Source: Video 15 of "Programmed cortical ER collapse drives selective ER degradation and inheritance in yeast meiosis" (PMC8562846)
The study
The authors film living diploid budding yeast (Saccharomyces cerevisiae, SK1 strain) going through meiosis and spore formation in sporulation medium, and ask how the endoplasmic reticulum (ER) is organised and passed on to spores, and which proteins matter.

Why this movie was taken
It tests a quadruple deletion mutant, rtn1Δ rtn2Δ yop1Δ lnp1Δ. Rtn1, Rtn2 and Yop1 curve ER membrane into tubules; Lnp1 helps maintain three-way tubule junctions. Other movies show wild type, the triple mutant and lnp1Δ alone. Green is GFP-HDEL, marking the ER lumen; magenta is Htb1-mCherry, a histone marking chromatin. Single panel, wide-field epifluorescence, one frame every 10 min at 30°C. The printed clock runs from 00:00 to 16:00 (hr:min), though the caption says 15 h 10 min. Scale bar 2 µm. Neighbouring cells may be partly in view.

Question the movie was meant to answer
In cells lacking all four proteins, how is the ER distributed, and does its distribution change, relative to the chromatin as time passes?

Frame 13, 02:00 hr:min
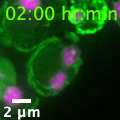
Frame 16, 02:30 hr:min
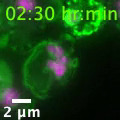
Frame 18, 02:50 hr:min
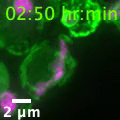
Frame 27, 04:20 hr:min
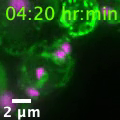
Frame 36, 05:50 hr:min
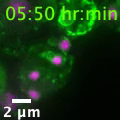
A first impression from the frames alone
Nuclear division finishes while the cortical ER stays; gathering comes more than an hour later and is incomplete. Frames: the GFP-HDEL rim is long and partly doubled while Htb1-mCherry stretches in anaphase II (frames 17-18). It is still thick when four masses exist (frame 20). Only near frame 27 do large internal ER bodies dominate, and thin cortical strands remain at frames 28-33. The study's wild-type and triple-mutant cells gather ER within about 20 min of anaphase II. Inference: losing Lnp1 together with the three tubule shapers may uncouple ER release from the chromosome cycle, either because sheet-like ER has more contact with tethers or because it cannot be pulled into strands. The order of events is clear here; the genetic cause is not, from one cell.

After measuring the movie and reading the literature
Cell-edge membrane stays put while chromosomes separate
In the one filmed yeast cell lacking four proteins that shape the endoplasmic reticulum, most of this membrane was still at the cell edge when the last chromosome split began, and a second, abrupt loss from the edge came about 90 minutes later, as the published figure of this same cell already shows in part.

The tests this claim most needs cannot be run here: more quadruple-mutant cells, full z-stacks, and a spore-membrane marker. Everything below on the mutant rests on one cell.

When yeast make spores, most endoplasmic reticulum (ER) lets go of the cell edge at the second chromosome division. The reader saw that in a cell lacking Rtn1, Rtn2, Yop1 and Lnp1 the edge ER stays while chromosomes divide and gathers inside more than an hour later, incompletely.

The sequence is real in this cell. Anaphase II runs from frame 17 to 19, with four chromatin masses at frame 20. The cortical share of ER was 0.66 at anaphase II onset, 0.44 at four masses, 0.35-0.48 until +80 minutes, and 0.30 at frame 27, when bright bodies appeared beside two nuclei. Strands remained to about frame 36. In the two comparison cells measured, release was prompt: 0.16 at onset in a triple mutant, and 0.13 ten minutes after onset in wild type. The contrast is not absolute. About a third of the mutant's onset share left on time, and another triple-mutant cell kept a long rim early in anaphase II by eye.

Is the late gathering delayed? ER near nuclei also jumps late in the comparison cells, at +70 minutes, against +90 here. That makes the reader's hour-long delay look smaller, because early release and late gathering are different events. But the evidence is mixed. In wild type, correcting for area removes the jump, which then reflects nuclei moving inward. Neither comparison cell loses cortical ER at that time. So an ordinary second step roughly on time (about 0.45) and a late version of the failed release (about 0.35) both remain open.

Excess tether contact as the cause is untested. The paper found unchanged tether clustering in the triple mutant, and artificial tethers did not prevent bulk collapse, though tethered Rtn1 raised the retained ER. Three-slice projections could also hide ER above and below.

The main result is already published. The nearest paper, and the only one opened, is the source, PMC8562846. It says all observed quadruple-mutant cells kept large cortical spans at anaphase II, citing this video, and Fig. 3 E shows this cell then and later, with internal bodies and arrowed cortical strands. What is left as new is the timing of a second loss in one cell, which is too little for a general claim. Figures 4-7, S2 and S4-S7 were not opened.

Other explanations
(1) Late release: the same detachment event, mostly postponed (the reader's uncoupling): about 0.35. For: the second cortical fall occurs in 1 of 1 mutant and 0 of 2 comparison cells. Against: a partial drop, 0.66 to 0.44, is on time (0 to +20), and the later gathering falls only 10-20 min after the near-nucleus jump in V1 and V12. (2) ER outside the imaged plane, or a focus change at frames 26-27: about 0.15. For: the panels are maximum projections of three central slices; focus shifts near frames 24-25. Against: nuclei stay in focus and the internal bodies persist for many frames. (3) A sick or unusual cell: about 0.05. Strain spore death is about 23% and tetrads are fewer, but all observed cells were class III. (4) Excess tether contact of sheet-like ER as cause: untested in the quadruple mutant; the paper found no altered tether clustering in the triple mutant, and artificial tethers did not stop bulk collapse, although tethered Rtn1 did increase retained ER.

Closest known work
PMC8562846 (opened; the source, passages read): same cell, same retention at anaphase II, same late image. Left as new: only the minute-by-minute timing of the second loss in this one cell. It is the only paper opened. Not opened, abstract openings only: PMC5021524 (atlastin, lunapark and reticulons, ER network in higher eukaryotes); PMC8546617 (RTN1/YOP1 in Podospora meiosis, spindle dynamics); PMC13720134 (ER autophagy in gametogenic rejuvenation); PMC6711709 (nuclear remodelling in yeast meiosis II). These are leads, not tests.

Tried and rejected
Misplaced hand ellipses were redrawn and varied in position and size. Rim coverage was noisy and did not separate genotypes; halo/interior ratio was flat. Halo share partly follows nuclei moving inward, so area-corrected enrichment and nuclear depth were added: this weakened the 'second step on schedule' claim, which was lowered from 0.65 to 0.45. An earlier count of 0 of 5 comparison movies keeping cortical ER was narrowed to 0 of 2 measured, because V13 keeps a long rim early in anaphase II. Main and V14 are different movies; one near-duplicate frame pair (76-77) lies outside the window. Not run: cortical timing in V13 and V20, and a second quadruple cell (none available).

